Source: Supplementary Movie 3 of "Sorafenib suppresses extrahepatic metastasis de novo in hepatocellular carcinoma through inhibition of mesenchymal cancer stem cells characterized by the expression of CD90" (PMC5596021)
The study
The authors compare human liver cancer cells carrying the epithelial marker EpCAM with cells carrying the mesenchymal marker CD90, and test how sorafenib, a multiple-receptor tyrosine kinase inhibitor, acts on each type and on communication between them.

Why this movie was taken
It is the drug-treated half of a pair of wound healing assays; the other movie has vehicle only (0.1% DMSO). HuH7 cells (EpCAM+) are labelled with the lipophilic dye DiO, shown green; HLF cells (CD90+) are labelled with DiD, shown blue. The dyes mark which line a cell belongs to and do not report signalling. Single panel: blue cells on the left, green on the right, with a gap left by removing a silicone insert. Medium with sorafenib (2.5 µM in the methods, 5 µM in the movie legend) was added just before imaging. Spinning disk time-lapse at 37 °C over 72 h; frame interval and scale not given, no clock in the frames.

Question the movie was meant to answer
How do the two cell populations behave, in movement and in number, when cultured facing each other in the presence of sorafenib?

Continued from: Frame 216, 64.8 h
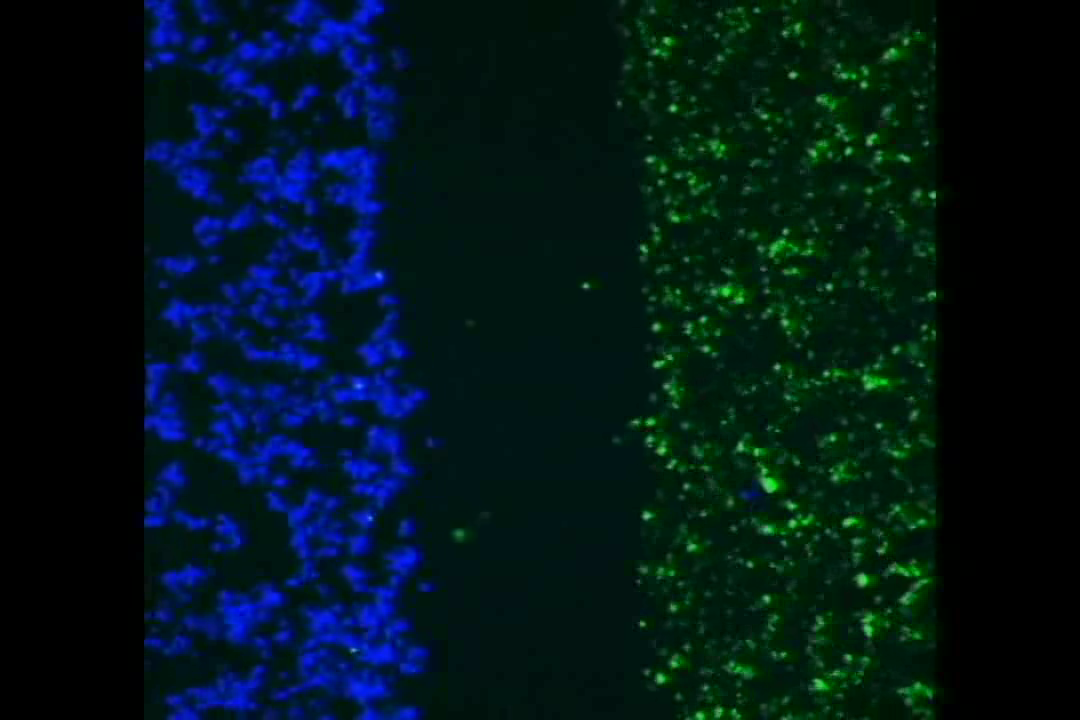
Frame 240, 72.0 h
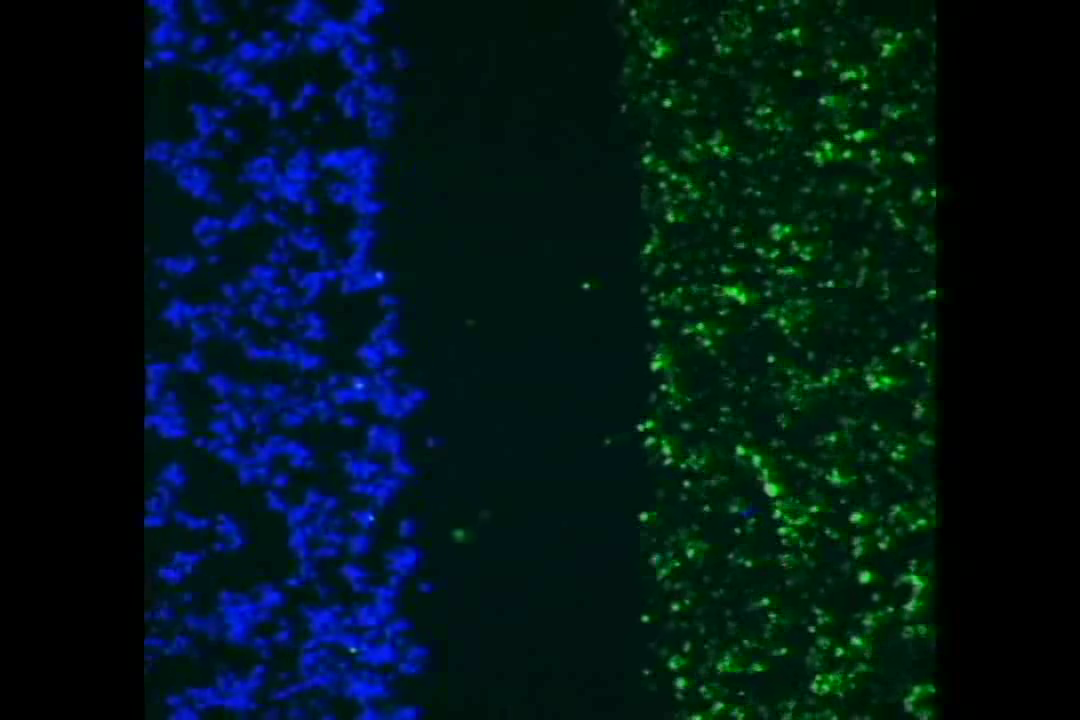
HuH7 cells remain active inside a sheet that does not advance, while HLF cells end the three days almost motionless. The large DiO body persists through 72.0 h without visible daughters but becomes smaller and rounder, losing about a fifth of its bright area by 67.8 h, so normal mitosis is still less likely. The chain of puncta joined to it persists and straightens, which keeps one elongated cell with unevenly held dye as a rival to my rounded-cell reading; chance alignment of neighbours remains possible. The DiD-positive object slides roughly 8% of the gap width along the sheet, mostly between 66.0 and 69.6 h, while the body barely follows. That fits a crawling stray HLF cell or passively carried material.

At the edge, the faint spot creeps outward about 4% of the gap after 67 h as the bright punctum draws back slightly, which favours separate objects or a stretching cell over a cell translocating.

HLF clusters keep their outlines, and neither line visibly expands. Vehicle-treated fronts have each advanced by about a sixth of the gap by the end, so slow baseline behaviour does not explain the standstill. Sorafenib restraint fits, but loss of viability could also produce it and needs its own measurement.

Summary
In a barrier-removal assay, edge cells would normally protrude into free space while division adds cells behind, both aided by growth factor and RAF-ERK signalling, which sorafenib inhibits. Here neither liver cancer line narrowed the strip in 72 h. The CD90+ HLF cells drew in during the first 15–20 h: spaces in their layer grew from about a quarter to over a third of its area, a stretch of front withdrew by close to a tenth of the gap at 8–10.5 h, and the mean front ended about 4% of the gap behind its start. They then became almost motionless to 72 h, leaving spaces unfilled. The EpCAM+ HuH7 cells kept rearranging inside their sheet from the start, but its edge did not advance. A small DiO-positive excursion began near the middle of that edge at about 13.6 h, then paused, moved and partly reversed without neighbours following. At about 60 h a large DiO body appeared deep in the sheet and persisted. The loss of both labels from 22.6 to 24.4 h was an imaging dropout, since both layers returned in place.

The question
For movement, the answer is fairly clear: under sorafenib the two populations stayed apart, with no collective invasion, no contact and no visible attraction or repulsion. The vehicle movie supports a drug effect: there both fronts creep inward and narrow the gap by about a third, and HLF cells fill much of their open space, although vehicle cells do not close the gap either. For number, neither obvious expansion nor mass loss is seen, but DiD and DiO do not resolve single cells, so modest division balanced by death could be missed. With one field per condition and no signalling reporter, the pair cannot show how sorafenib acts or whether communication between the lines changed; that needs replicates, single-line cultures and viability data.

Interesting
First, HLF cells contract and then freeze. Early on they change shape nearly as much as vehicle cells, but towards open space; after 29.5 h they change far less than vehicle cells do. They could be quiescent, strongly restrained or dead but attached. I am confident of the sequence, not its cause. A live/dead dye, an actin reporter and drug washout would separate these.

Second, HuH7 cells rearrange about as much as with vehicle without advancing their sheet, so local motion may persist while edge protrusion or directional coordination is lost. I am moderately sure, because vesicle traffic can also move DiO puncta. Nuclear tracking with a membrane reporter, with and without sorafenib, would test this.

Third, several DiO-positive specks lie within the HLF layer. Some are visible by 1.5 h, and coarse first images could hide them earlier, so many may simply be HuH7 debris present from the start; transferred dye or vesicles taken up by HLF cells remain possible. One speck jumped while the cells around it stayed put. I am fairly sure of the specks but unsure of uptake. Confocal sections and a genetically encoded HuH7 membrane label would help, with DiO-only medium as a control.

